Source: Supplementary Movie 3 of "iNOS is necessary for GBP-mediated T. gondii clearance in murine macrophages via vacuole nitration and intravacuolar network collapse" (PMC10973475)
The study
The authors ask how guanylate binding proteins (GBPs, host proteins induced by interferon gamma) and inducible nitric oxide synthase (iNOS) affect the parasite Toxoplasma gondii inside mouse macrophages.

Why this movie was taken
It follows individual parasites over many hours in live cells. The cells are mouse RAW 264.7 macrophages (RAW-Cas9) with inducible GBP2 fused to a blue fluorescent protein (mBFP2-GBP2), primed with interferon gamma and the TLR2 ligand Pam3CSK4, with or without the iNOS inhibitor 1400W; the legend does not say which applies here. The parasites (type II Me49) express GFP, shown green; magenta is presumably mBFP2-GBP2. Single panel, 20x objective, three z-planes covering 8 µm, stated interval 20 min. The printed clock runs from 00:30:00 to 18:30:00, apparently h:min:s; whether it counts from infection is not stated. Scale bar 5 µm.

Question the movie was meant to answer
How do the parasite signal and the GBP2 signal behave over time, in position, shape, number and brightness, and how do they relate to each other?

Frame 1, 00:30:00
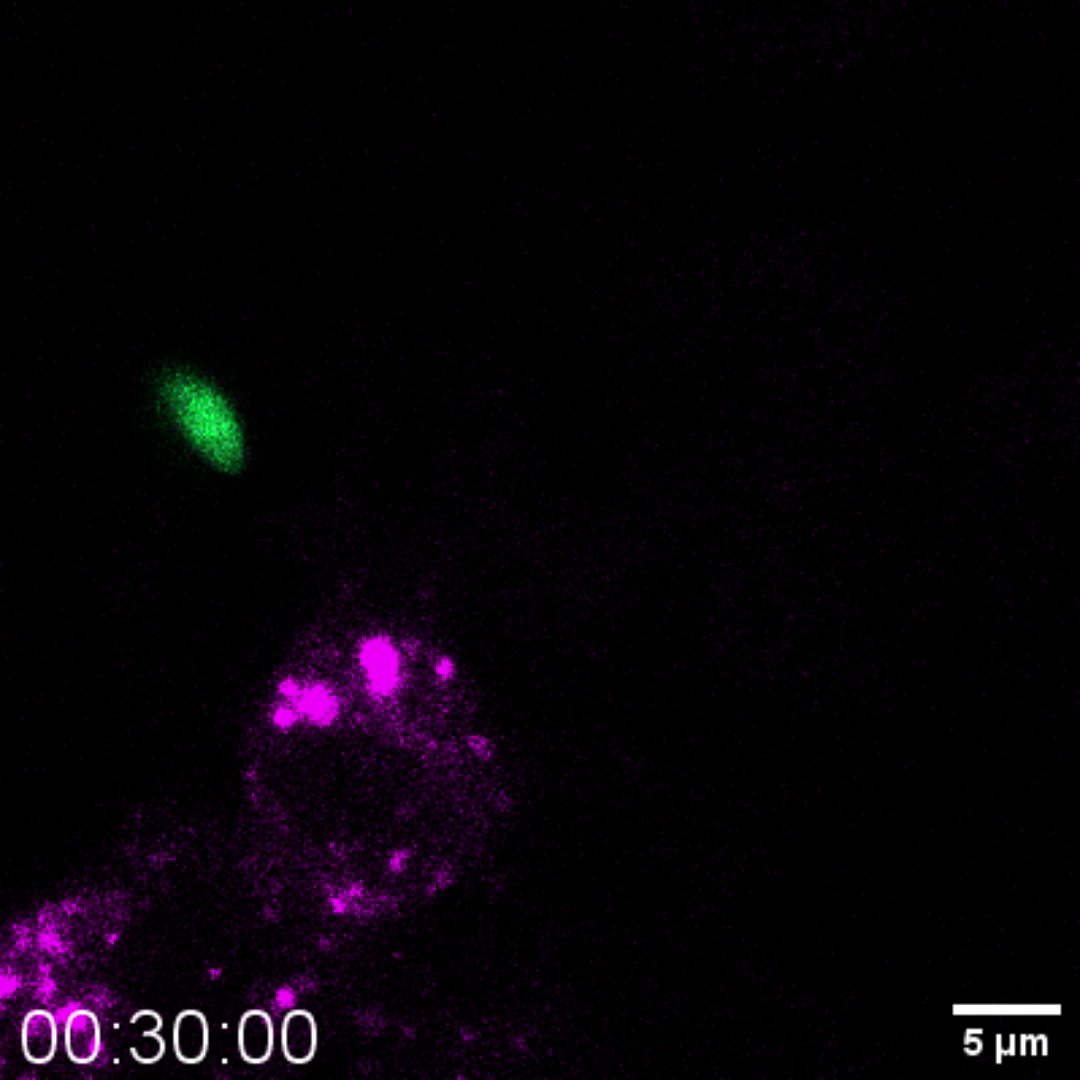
Interferon gamma has primed these macrophages to attack a parasite that normally hides from them. Toxoplasma tachyzoites invade actively and enclose themselves in a parasitophorous vacuole that avoids fusing with lysosomes. In other work, primed mouse cells load IRGs and GBPs, membrane-binding GTPases, onto vacuoles of susceptible strains such as type II, and the vacuole membrane can then break, exposing the parasite to the cytosol. Interferon plus a TLR2 ligand also induces iNOS, whose nitric oxide can restrict the parasite; whether 1400W blocks it here is not stated. The movie probes whether GBP2 reaches a parasite, and whether that parasite then keeps its shape and GFP, divides or is lost.

At this point GBP2 has not engaged the parasite. One GFP-positive tachyzoite, about 6 µm long, is smooth and tapered, so its cytoplasm appears intact, and no GBP2 surrounds it. It lies several micrometres from the nearest clearly GBP2-positive macrophage, so it is probably extracellular, although a host with little GBP2 cannot be excluded without a membrane marker. In that macrophage, GBP2 is weakly diffuse in the cytoplasm around a dark, probably nuclear region, and concentrated in puncta and larger bodies up to 2–3 µm. These hold no visible parasite GFP and are probably GBP2 stores on vesicles or aggregates.

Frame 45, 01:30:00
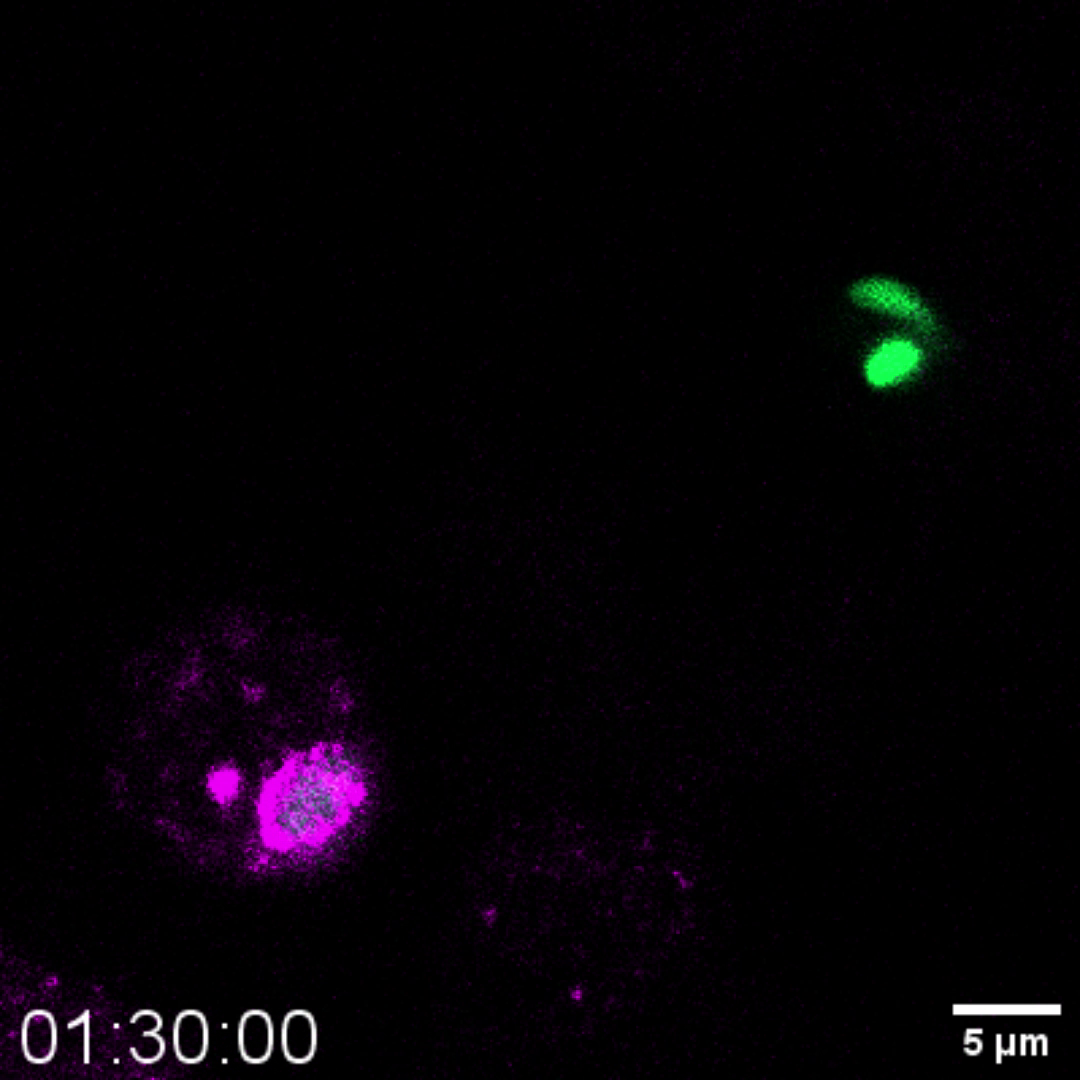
The macrophage has taken in a parasite, or been invaded by it, and coated it with GBP2 within about 20 minutes. At 00:50 a bright, smooth tachyzoite, probably the one seen earlier, lay against the cell edge with no GBP2 around it; by 01:10 it sat inside a thick, nearly closed GBP2 shell. Such fast assembly suggests that priming had already stocked GBP2, which then gathered on the vacuole membrane; in mouse fibroblasts GBP2 is held in vesicle-like structures and loads onto the vacuole within minutes of infection (PMC4786432). The large GBP2 bodies fell from several to one, so they may have supplied it, though some could have left the focal planes.

By 01:30 the coat is ragged but still a closed shell with a dimmer core, about 6.6 µm long as before, while the parasite's GFP has faded sharply. Leakage through a breached vacuole and parasite membrane is possible, but no GFP appears in the surrounding cytoplasm, and a section through the coat above or below the parasite would look the same. Focus does change here: an uncoated parasite elsewhere was barely visible at 01:10, and two bright GFP-positive bodies lie near there now, which also argues against general bleaching.

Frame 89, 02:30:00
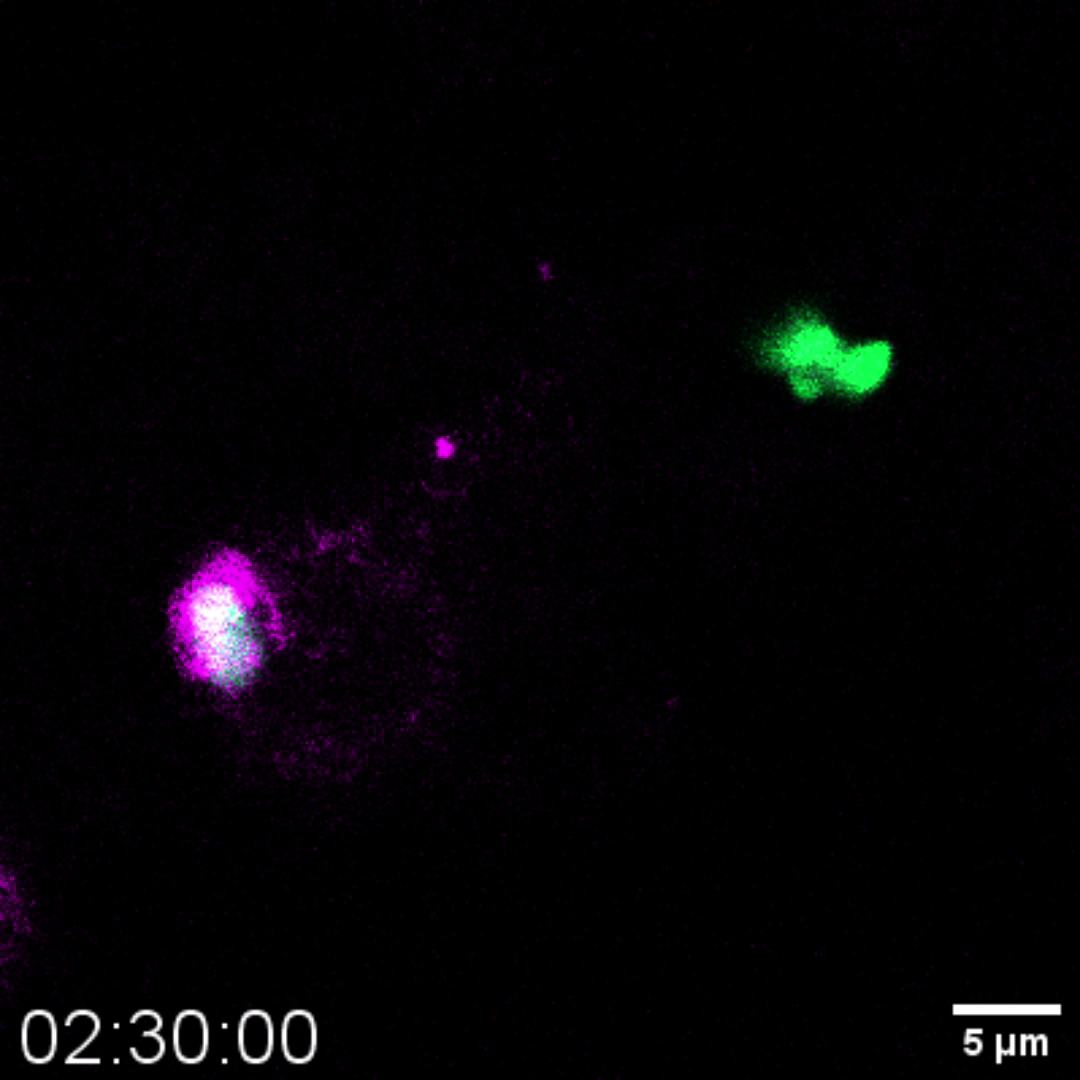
The coated parasite keeps its GFP under the GBP2 attack, so the fade at 01:30 was probably a focus effect and not leakage. By 01:50 bright GFP is back in a rounded body about 3.5 µm across with a thick GBP2 cap on one side. At 02:10 the coat is a gapped mesh around a smaller GFP patch, and by 02:30 GFP fills an oval of about 5.2 by 3.1 µm, close to its size at 01:10. The parasite has therefore not visibly swollen, and the round form at 01:50 fits a tachyzoite seen end-on.

GBP2 overlaps much of the GFP at 02:30, consistent with either entry into the parasite or membrane coat above and below it. The remaining GBP2 body drew up against the coat and is no longer separate, so it probably merged.

The GBP2-free parasites stay bright and clustered. Their apparent number shifts too quickly for division, so movement or focus is likelier.

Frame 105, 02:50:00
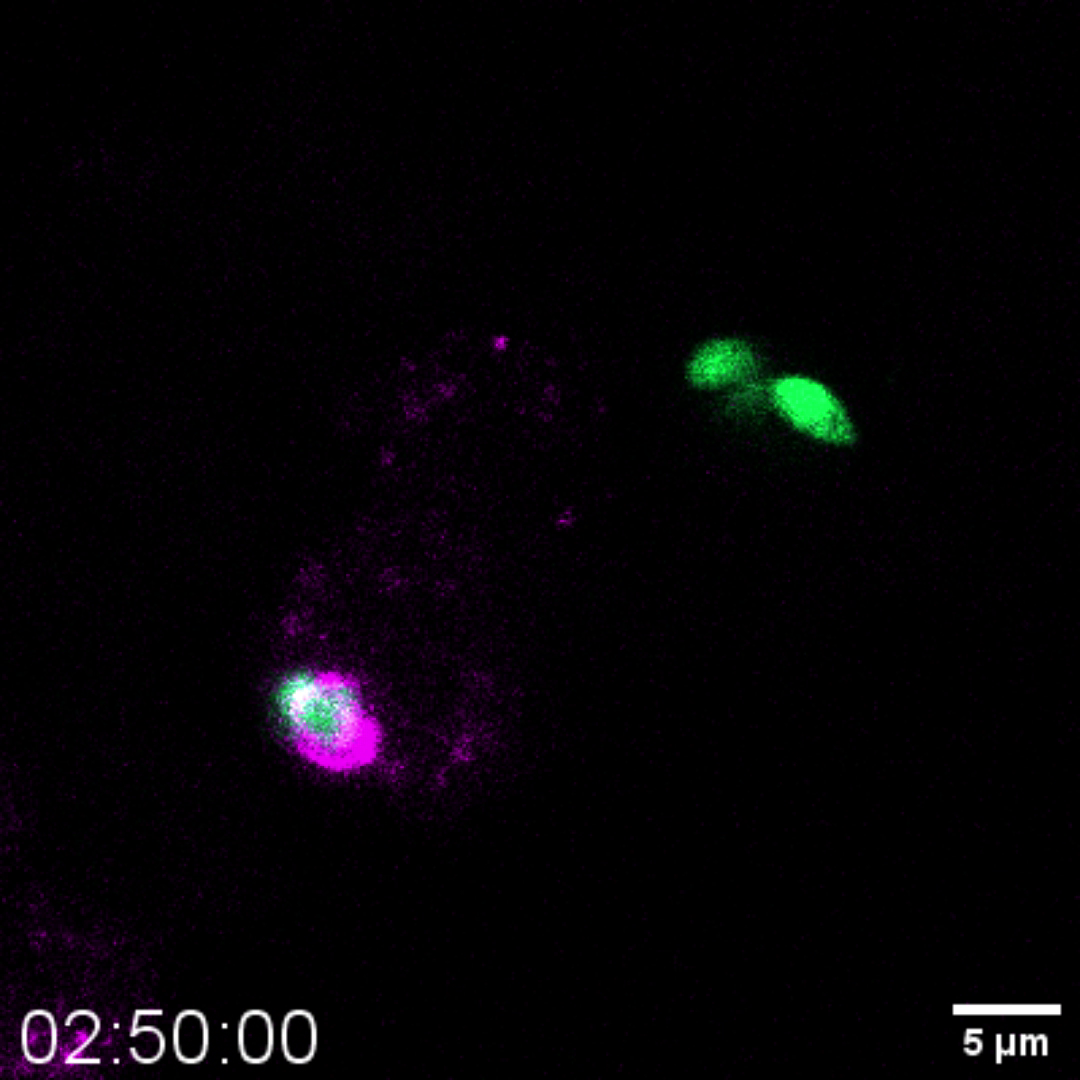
The macrophage still holds the parasite in a dense GBP2 coat, and the coat has become more compact and lopsided. The complex has shortened from about 6.5 to 5.5 µm, with a thick GBP2 cap on one side and a thinner rim around a rounded, slightly notched GFP body. The rim now encloses a core where GFP dominates, which favours GBP2 on a surrounding membrane over GBP2 filling the parasite, although a turn of the complex could produce the same view. The parasite's GFP is only slightly dimmer than in the uncoated parasites, so damage is not shown.

The coated parasite has moved about 7 µm together with its host and remains at the cell's edge. A second, faintly GBP2-positive cell with puncta, which has been passing around the host since about 01:30, now touches it on the side toward the uncoated parasites; it carries no coated parasite.

The uncoated parasites separate into two clear bodies, one smoothly tapered, plus a faint signal between them. They still attract no GBP2.

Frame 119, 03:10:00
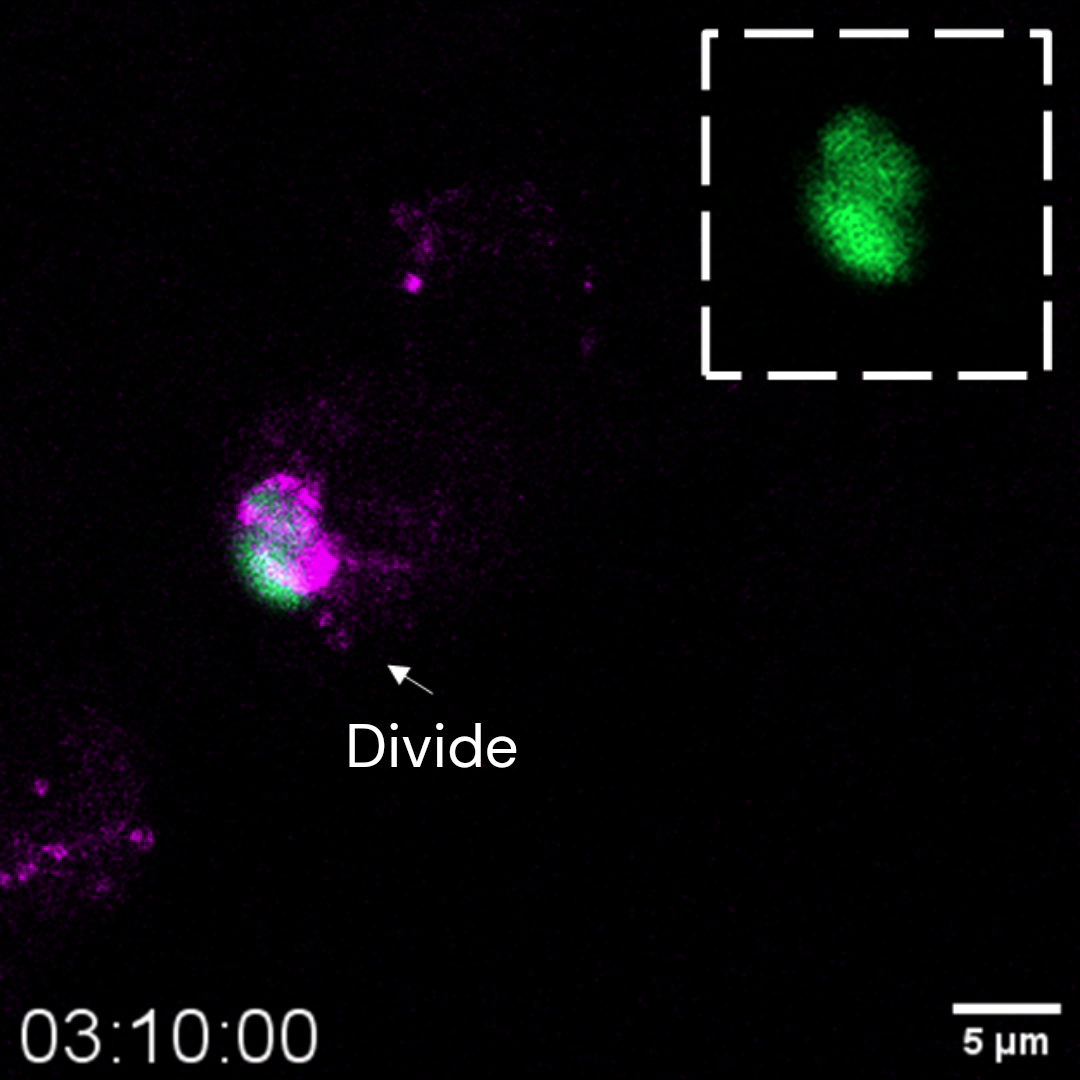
The GBP2-coated parasite appears to be dividing, which would mean that the coat has not stopped its growth. The GFP-positive body has lengthened to about 6 µm and now has two unequal lobes, clearest in the inset, which by its shape is an enlarged GFP-only view of this vacuole. The authors label it "Divide". Toxoplasma divides by endodyogeny, building two daughters inside the mother. A split this early would probably need a parasite already well into its cycle when it entered. The lobes are not cleanly separated, so a turned or bent single parasite remains possible.

GBP2 has spread unevenly, capping one lobe and thickening at one side near their junction, while the brighter lobe's outer face is largely bare; the membrane has probably been reshaped as its contents lengthened.

The uncoated parasites may lie behind the inset, so their absence is not evidence of loss.

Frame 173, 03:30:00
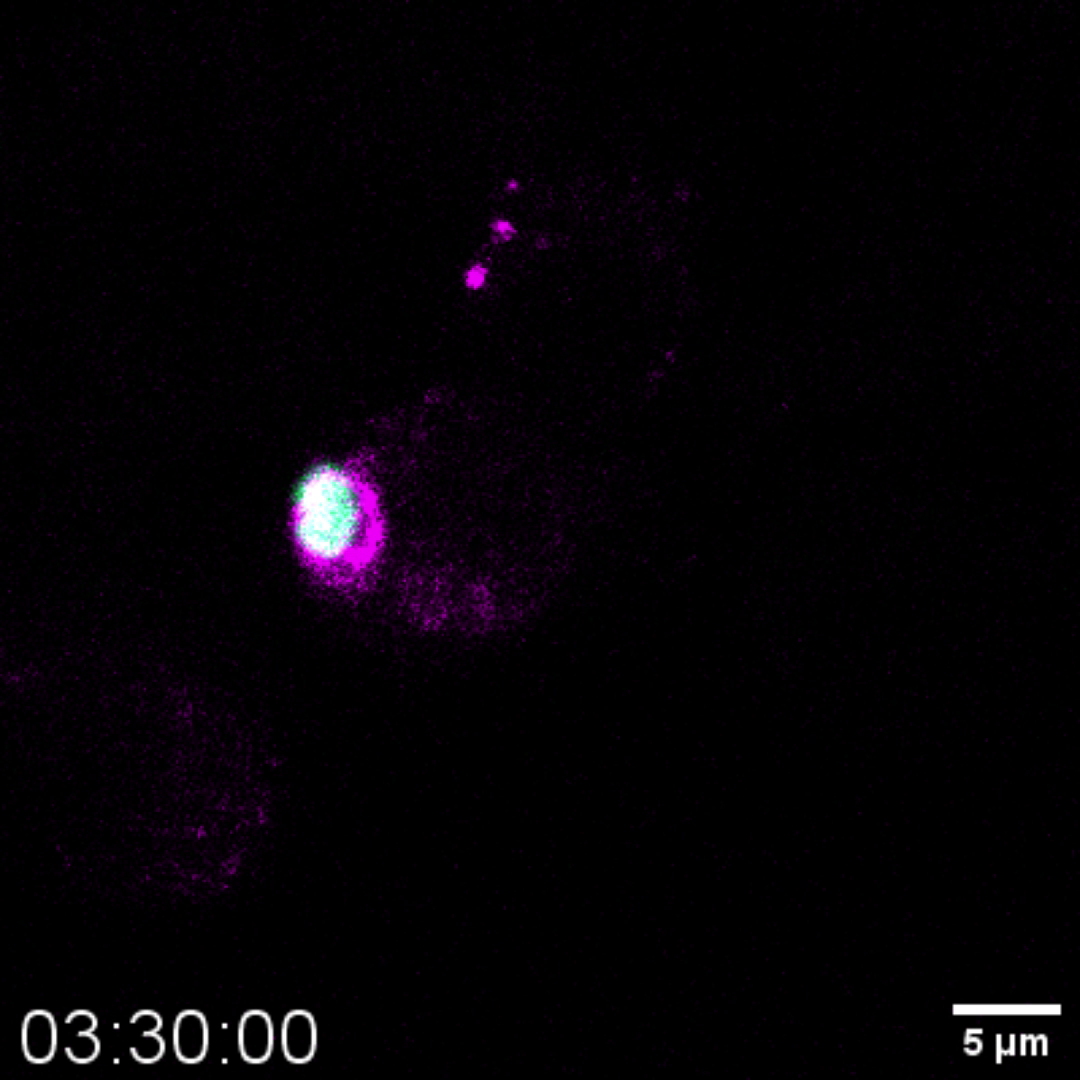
The macrophage keeps its GBP2 assault on the parasite going, and GBP2 now seems to sit in two places. A crescent runs along the side facing the host interior, probably on remaining vacuole membrane, and a separate strong signal matches the GFP body almost edge to edge. A GBP2-poor gap partly separates the two. This revives the idea that GBP2 has reached the parasite's surface or interior, as other work describes after vacuole breach, although coat above and below could look similar. Bleed-through is unlikely, since bright uncoated parasites showed no GBP2 signal.

The division is not confirmed here. The two-lobed body of about 6 µm has become a bright, compact oval of about 4.3 by 3 µm, without two resolvable parasites. Daughters stacked in depth, or a single parasite that turned or contracted, would fit. Its strong GFP argues that its contents have not been lost.

With the inset gone, the uncoated parasites are not visible; they probably left the imaged volume, but their fate is unknown.

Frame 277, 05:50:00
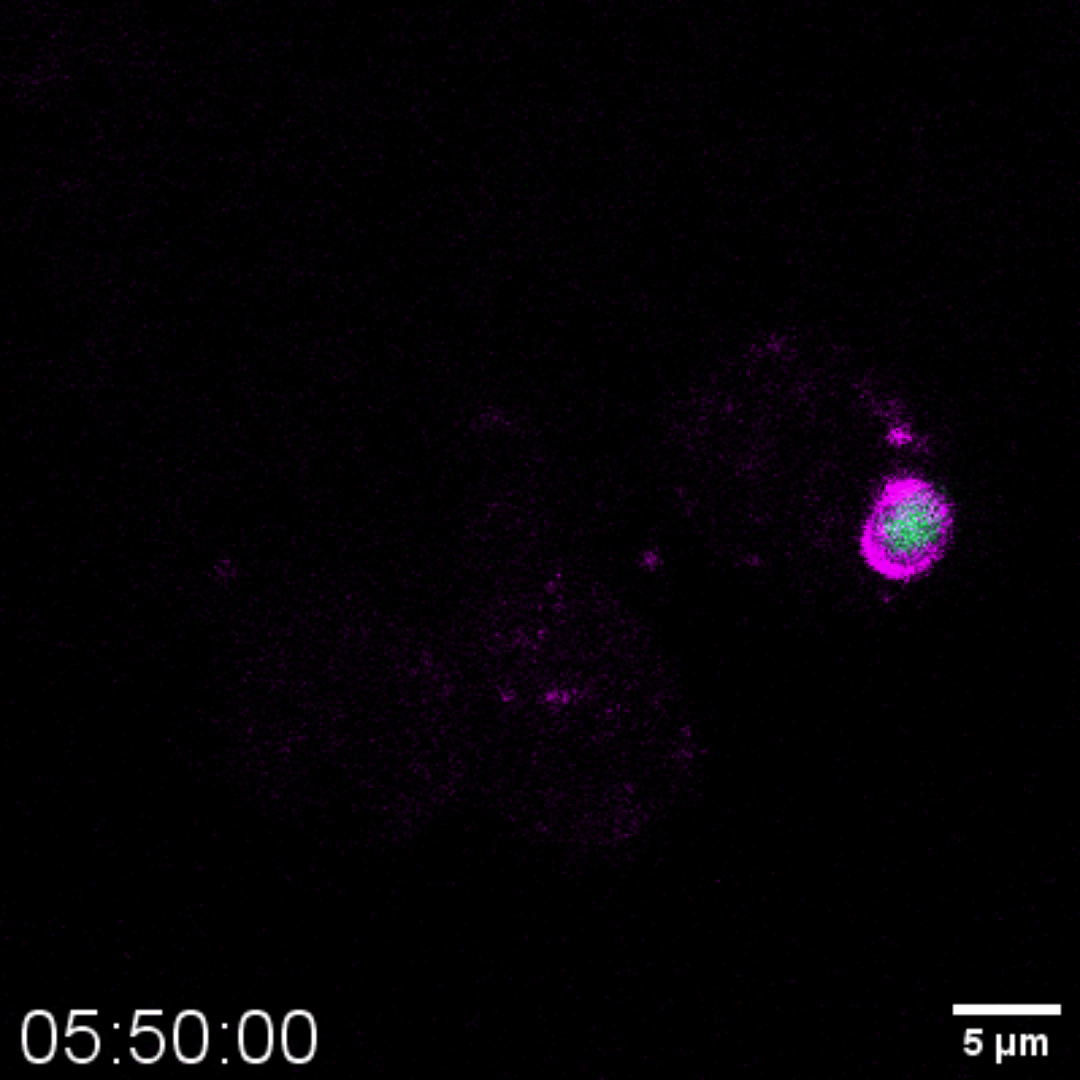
The macrophage keeps the GBP2-coated parasite as one compact unit for more than two hours without clearing it. The host migrates while the complex swings around its periphery to the opposite side, ending about 26 µm from where it was at 03:30, so the coated vacuole travels with the cell.

GBP2 remains a thick, lopsided shell, usually heaviest toward the host interior. From 04:30 to 05:30 a GFP-dominated core lies inside it, which weakens my 03:30 reading that GBP2 had entered the parasite. Membrane coat above and below is now likelier.

The parasite's outline keeps hinting at two bodies. A fainter lobe sits beside the main one at 04:10, a notch cuts into the GFP at 05:10, and a slight waist is visible at 05:30. From 04:30 to 05:30 the GFP body is about 5 µm long and 3.5–3.9 µm wide, wider than a lone tachyzoite at under 3 µm. Two daughters lying side by side or stacked would fit, and so would one bent parasite; no gap separates two parasites, and no further increase follows.

By 05:50 GFP has dropped sharply from its 05:30 level while GBP2 stays strong. Loss of parasite integrity is possible, but the earlier fade reversed, and a different focal level through the shell could also dim the core.

